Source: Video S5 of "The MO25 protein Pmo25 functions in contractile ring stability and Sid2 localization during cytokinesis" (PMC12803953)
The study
The authors use mutants, live imaging and binding assays to ask what Pmo25, an essential protein of Schizosaccharomyces pombe already linked to cell polarity and cell separation, does during cytokinesis.

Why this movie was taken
Temperature-sensitive mutants may keep some Pmo25 function, so the gene was deleted completely. Cells are pmo25Δ, grown from spores dissected from a heterozygous diploid and imaged on agar at 25°C; a companion movie shows pmo25+ cells. Left panel: merge. Middle, grey (red in the merge): Rlc1-tdTomato, the myosin-II regulatory light chain marking the contractile ring, together with mRFP-Atb2, α-tubulin marking microtubules; both share one channel. Right, grey (green in the merge): GFP-Psy1, a plasma membrane marker (printed "Pys1" in the frames). Each frame is a maximum projection of 7 confocal planes 1.0 µm apart, every 8 min, with the printed clock running from 0 to 168 min. Scale bar 5 µm.

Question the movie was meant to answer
How do the contractile ring and the plasma membrane at the division site behave over time in cells without Pmo25?

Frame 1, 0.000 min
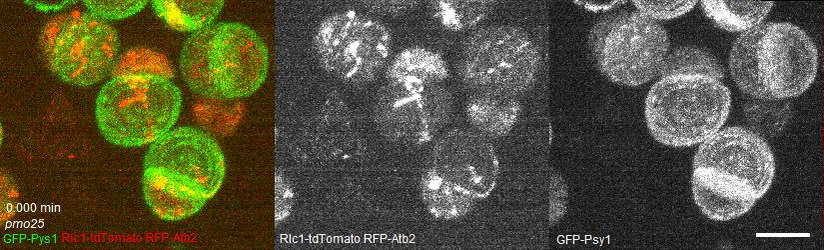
Fission yeast normally grow as rods and divide medially. Myosin-II and actin form a ring that constricts while vesicles deliver membrane and septum-building enzymes behind it; the septum is then digested to free the daughters. From other work, Pmo25 acts with the kinase Nak1 upstream of Orb6, in the network supporting polarized growth and separation. Complete deletion tests whether the ring and membrane also need Pmo25 to close the division plane.

These cells have already lost polarity: they are nearly spherical, and several remain pressed together in pairs or clusters, consistent with failed separation, though contact alone does not prove it. They are at different stages. In the lowest cell or pair, a broad, intense GFP-Psy1 band crosses between two compartments, probably division-site membrane seen obliquely in projection, with a curved Rlc1/tubulin-channel line along part of it. Whether that membrane is sealed cannot be told yet. The neighbour above has Psy1 around its periphery but no membrane partition across its middle. Inside it lie a short, bright bar, probably a spindle or microtubule bundle, and a thin line reaching the cortex that could be a ring seen edge-on. Because both markers share a channel, only later behaviour can distinguish ring from microtubules.

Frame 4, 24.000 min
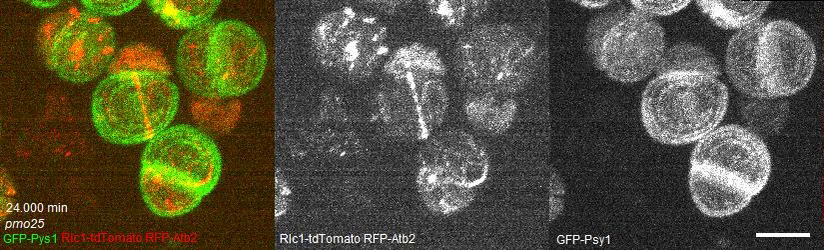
The cell in the middle has gone through anaphase and organized its contractile ring, so the earlier ambiguity resolves. Its short bar was a spindle: by 8 min it had lengthened from roughly 2.5 to 6 µm across the cell, and by 16 min it was gone, leaving faint curved filaments, probably reorganizing microtubules. The line perpendicular to it stayed and went from patchy, with a loop at one end, to straight and compact, as expected for an Rlc1 ring seen edge-on. Ring condensation and its placement across the spindle axis therefore still occur without Pmo25, even in a round cell. The ring spans about 6.2 µm at both 16 and 24 min, and GFP-Psy1 shows no clear ingrowth, so constriction has not visibly begun.

In the lowest cell, a short bar in the upper compartment gives way at 8 min to a thin straight line about 3 µm long, gone by 16 min, so this compartment may also have passed through anaphase. The curved line persists and brightens on one side, which by 24 min lies about 1 µm inside the cortex. Its persistence favours Rlc1 over dynamic microtubules, and its place in the upper compartment suggests one side of a tilted ring, separate from the persistent Psy1 band.

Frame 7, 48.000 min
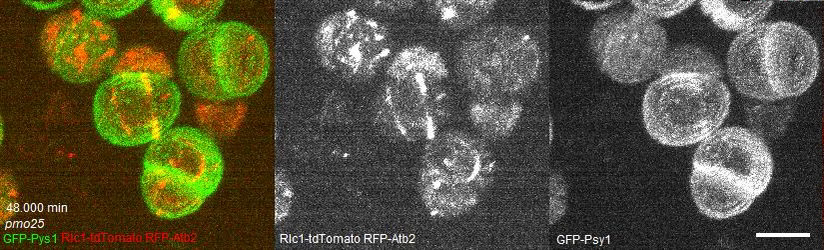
The two rings have now separated in stage: the lowest cell's ring is constricting, while the middle cell's ring still spans the cell. In the lowest cell, the Rlc1 arc is the brighter side of a tilted ring. At 32 min it belongs to a loop roughly 5 µm across, which is about 4 µm by 48 min, as its bright side moves from about 1 to 2 µm inside the cortex. GFP-Psy1 fills the space behind that side as a widening crescent, so membrane is ingressing with the ring, mainly from one side. The darkening of the interior at 48 min is not part of this: the middle cell's interior dims too, as when the stack moves off the cells' caps. The Psy1 band below is probably an older partition.

In the middle cell, the Rlc1 line becomes two intense bars with a gap, but their outer ends stay at the cortex, about 6 µm apart. The gap appears at 40 min and deepens as the caps leave the stack, so it could mean uneven myosin or ring faces out of view, and does not establish breakage. Psy1 shows no clear furrow. Curved filaments beside the ring are probably microtubules rebuilding an interphase-like array.

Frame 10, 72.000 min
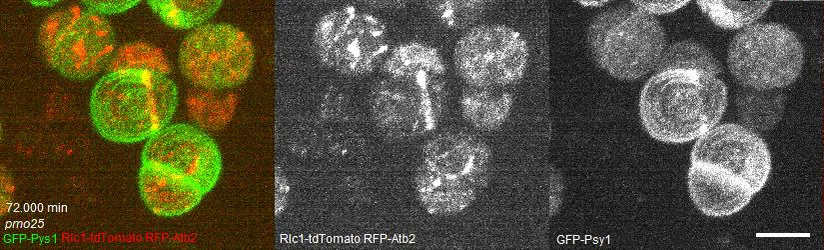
The septated cell at the right edge of the group has apparently lysed. At 48 min GFP-Psy1 outlined its periphery and a curved partition. By 56 min both are gone, leaving a still rounded body about 7 µm across (from about 8.5) with diffuse signal in both channels, probably collapsed cytoplasm plus autofluorescence. Losing roughly half its volume at once means turgor was lost; a leak through a weak wall or septum would fit, but the body kept much of its contents and no rupture site is visible. Neighbours already lacking a Psy1 rim, including the one with clumpy red-channel signal, are probably dead too.

The middle cell concentrates Psy1 where its ring meets the cortex: foci are bright at both ends by 64 min and persist, probably marking membrane delivery and the start of a furrow. The ring shortens slowly and lopsidedly, to about 5.3 µm at 72 min, as its lower end draws roughly 0.7 µm inward. The Rlc1 bars look continuous again when the cell caps return to view, arguing against breakage.

In the lowest cell, one side of the Rlc1 loop remains as a short bar on the edge of the Psy1 crescent, which widens from about 2.2 to 2.6 µm, so ingression continues slowly. The paler opening at 72 min reflects that same focus change, not closure.

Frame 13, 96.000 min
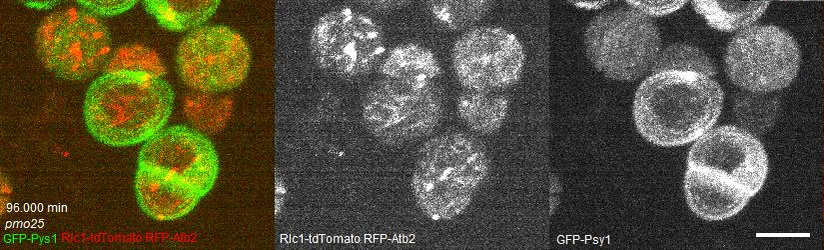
The middle cell loses its ring before dividing. Its Rlc1 line is continuous at 72 min, then dims along its length by 80 min, leaving bright ends, while the cell's cap is still largely in view, so this is loss of myosin rather than of focus. By 88 min it is a thin, bowed strand pulling inward from the lower cortex, and by 96 min only a focus remains at the upper cortex among curved filaments, probably microtubules. The ring had given up only about 1 µm of its 6 µm span, and GFP-Psy1 forms no partition across this cell, only cortical foci and a broadened rim. This looks like ring collapse or disassembly after very slow constriction, perhaps because too little membrane or septum anchored it. In other work, rings lacking paxillin Pxl1 and the glucan synthase Bgs1 also disassemble without making a septum (PMC4489101). A ring slipping obliquely out of view is less likely but possible.

In the lowest cell, Rlc1 traces the edge of the Psy1-poor area as an arc at 80 min, then bends and becomes dim and fragmented by 96 min. The Psy1 crescent behind it reaches about 2.8 µm by 80 min and advances no further, so ingression halts as the ring breaks up. The Psy1-poor area remains about 4 µm across and sharply outlined.

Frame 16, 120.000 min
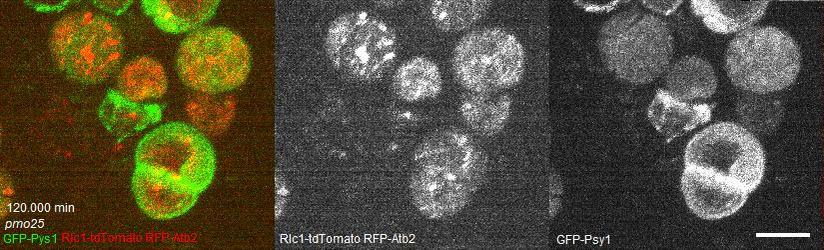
The middle cell lyses without ever dividing. After losing its ring, it stays rounded, about 8 to 9 µm across and swelling slightly through 112 min, with curved filaments, probably microtubules, fading inside. GFP-Psy1 still marks two cortical patches where the ring ends had been, but no partition forms. By 120 min the cell is a crumpled Psy1-lined remnant about 6 µm wide, and most of its Rlc1/tubulin-channel signal has gone. Such sudden emptying suggests that turgor burst a weak wall, perhaps at the faulty division site, though no breach is visible. The dead neighbour pressed against it shifts and looks rounder once that contact is lost. Another cell, cut off by the top of the field, also collapses: its smooth Psy1 outline at 104 min is shrunken and angular at 112 min, with a faint haze in the nearby agar, probably released contents. Its division stage cannot be judged.

The lowest cell survives, but its division plane is not progressing. Rlc1-channel signal is now scattered spots and shifting filaments with no clear ring, while the Psy1-poor area stays sharply edged and about 4 µm across. This fits stalled ingression after ring disassembly, although the projection cannot prove that area is an open pore.

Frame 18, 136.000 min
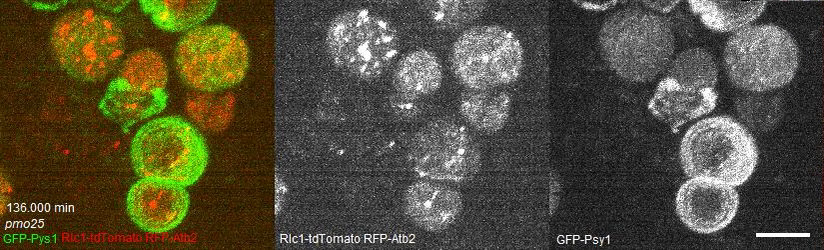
The two compartments of the lowest cell partly separate, showing that a membrane-sealed partition probably already lay between them. They stay pressed together through 128 min, then by 136 min have rounded into spheres about 7 and 6 µm across, each with its own GFP-Psy1 rim. The broad Psy1 band is replaced by a contact narrowing from about 6 to 4 µm. So abrupt a change fits septum breakdown, with turgor pushing the new ends outward; partial tearing is also possible, but neither cell has collapsed. Without Pmo25, separation is therefore not always blocked, but it is late: this band was present from the start, whereas in the companion pmo25+ movie daughters part within about 30 min of ring closure.

The upper daughter keeps its broad Psy1 crescent, still nearly 3 µm deep, after the cells round. The stalled furrow therefore lay inside the upper compartment, in a different plane from the partition that split. The Psy1-poor area fills in partly at 128 min, but the lower compartment brightens inside at the same time, so this is a change of focus rather than closure. A thin red-channel line at the contact could be residual Rlc1 or microtubules.

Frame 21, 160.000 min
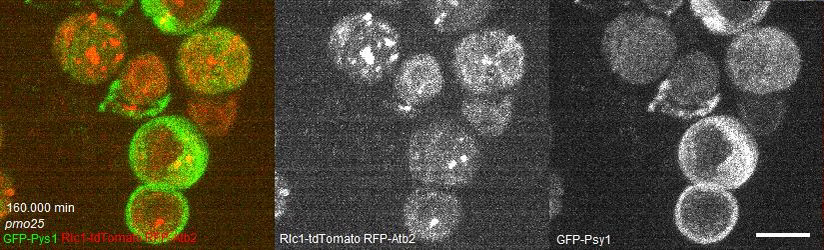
The surviving pair stays intact and attached, with neither daughter growing appreciably nor dividing further. The lower daughter keeps a fairly even GFP-Psy1 rim, but the upper one keeps its lopsided membrane crescent, broad on one side and projecting inward with a sharp edge. Its depth stays near 2.8 µm from 144 to 160 min, so it neither closes nor retracts. Missing the sphere's caps could explain a dim centre, but not this asymmetry. The partition that split was probably an older septum, and the ring that broke up lay in the upper compartment, leaving an unfinished oblique furrow. A fold or membrane-rich patch is also possible.

In the upper daughter, bright spots lie along that crescent and are reduced to two foci by 160 min, possibly leftover Rlc1 clusters. The thin line at the contact is gone at 144 min, and a similar one appears only briefly at 152 min, which favours microtubules.

The lysed middle cell deflates further by 144 min into a Psy1-lined cup under its dead neighbour, then stays unchanged.

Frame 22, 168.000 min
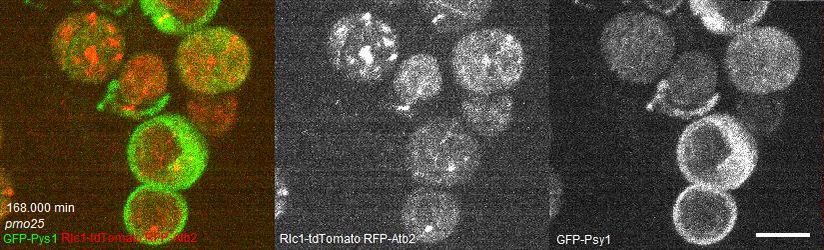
The surviving pair ends the movie stalled: intact and still attached, with no sign that the upper daughter is completing its division. Its GFP-Psy1 crescent keeps the same inward projection and sharp inner edge, so any unfinished furrow is neither closing nor retracting. Of the two foci beside it, one stays bright and the other has faded, too little myosin to make a working ring if they are Rlc1. The single bright spot in the lower daughter could be Rlc1 or a short microtubule bundle.

Across the movie, the middle cell shows that a ring can assemble and span a cell without Pmo25, yet shorten by only about 1 µm in nearly an hour, break up without a membrane partition, and be followed by lysis. The lowest cell's ring shrank further, with membrane following on one side, but also fragmented. In the companion pmo25+ movie, rings of about 4.6 µm close within about 40 min as Psy1 completes a plate behind them. This probably reflects poor coupling of the ring to membrane and septum growth, although general sickness of dying cells could contribute, and two rings cannot separate these.

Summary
In fission yeast, a medial actomyosin ring constricts while membrane and septum grow inward behind it. Without Pmo25, these rounded cells still start this program. In the middle cell, a spindle elongates by 8 min and is gone by 16 min. A compact Rlc1 ring then spans the cell across the former spindle axis and shortens only from about 6.2 to 5.3 µm by 72 min, with GFP-Psy1 concentrating where it meets the cortex by 64 min. The ring breaks up between 80 and 96 min, no membrane partition follows, and the cell lyses by 120 min. In the lowest cell, a tilted Rlc1 ring moves inward with a Psy1 crescent behind one side, which deepens from about 1 to 2.8 µm by 80 min and stops as the ring fragments by 96 min. Its two compartments round apart at 136 min, probably along an older septum, while the upper daughter keeps the crescent to 168 min, probably an unfinished furrow. A cell at the right edge that already had a partition apparently lyses between 48 and 56 min, and one at the top of the field collapses between 104 and 112 min. Poor coupling of the ring to membrane and septum growth is my inference.

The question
Partly answered. Without Pmo25, the ring assembles but constricts slowly or incompletely, and it can fall apart before membrane divides the cell. The middle cell shows this best: a ring nearly as wide as the cell at 48 min, cortical Psy1 foci from 64 min, only a ring remnant at 96 min, and collapse without a partition at 120 min. The lowest cell adds a one-sided furrow that advances with its ring and halts when the ring fragments, though an open pore cannot be proved in projection. In the companion pmo25+ movie, rings of about 4.6 µm at 56 min are closed by 96 min behind a complete Psy1 plate, and daughters part within about 30 min of closure. Other partitions, and the late separation at 136 min, suggest that division is not always blocked. Two rings, a shared Rlc1/tubulin channel and a focus that shifts between frames leave frequency, exact rates and directness open.

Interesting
1. Psy1 foci persist at the middle cell's cortex after its ring disappears. In wild-type cells Psy1 also gathers at the equator before constriction (PMC4833314), so membrane delivery may be targeted but not converted into ingression; local membrane folding is an alternative. Confidence is fairly high for persistence, low for cause. Imaging exocyst and Bgs glucan synthases with a separately coloured ring, plus electron microscopy, would test it.

2. Three cells collapse within one 8-min interval each, but not alike: the middle cell empties and crumples after ring loss, as the top-edge cell may do, while the partitioned cell at the right edge shrinks to about half its volume and keeps diffuse contents. Turgor may burst weak walls in some and membranes may leak in others. Confidence is fairly high for collapse, low for its site. Sorbitol rescue, a cell-impermeant dye and wall staining would test it.

3. The nearly round middle cell places its ring across the spindle axis. Nuclear position or residual polarity cues may set the plane without a rod shape. Confidence is moderate, from one cell. Tracking Mid1, Pom1, the nucleus and the spindle in three dimensions in many cells would distinguish these.

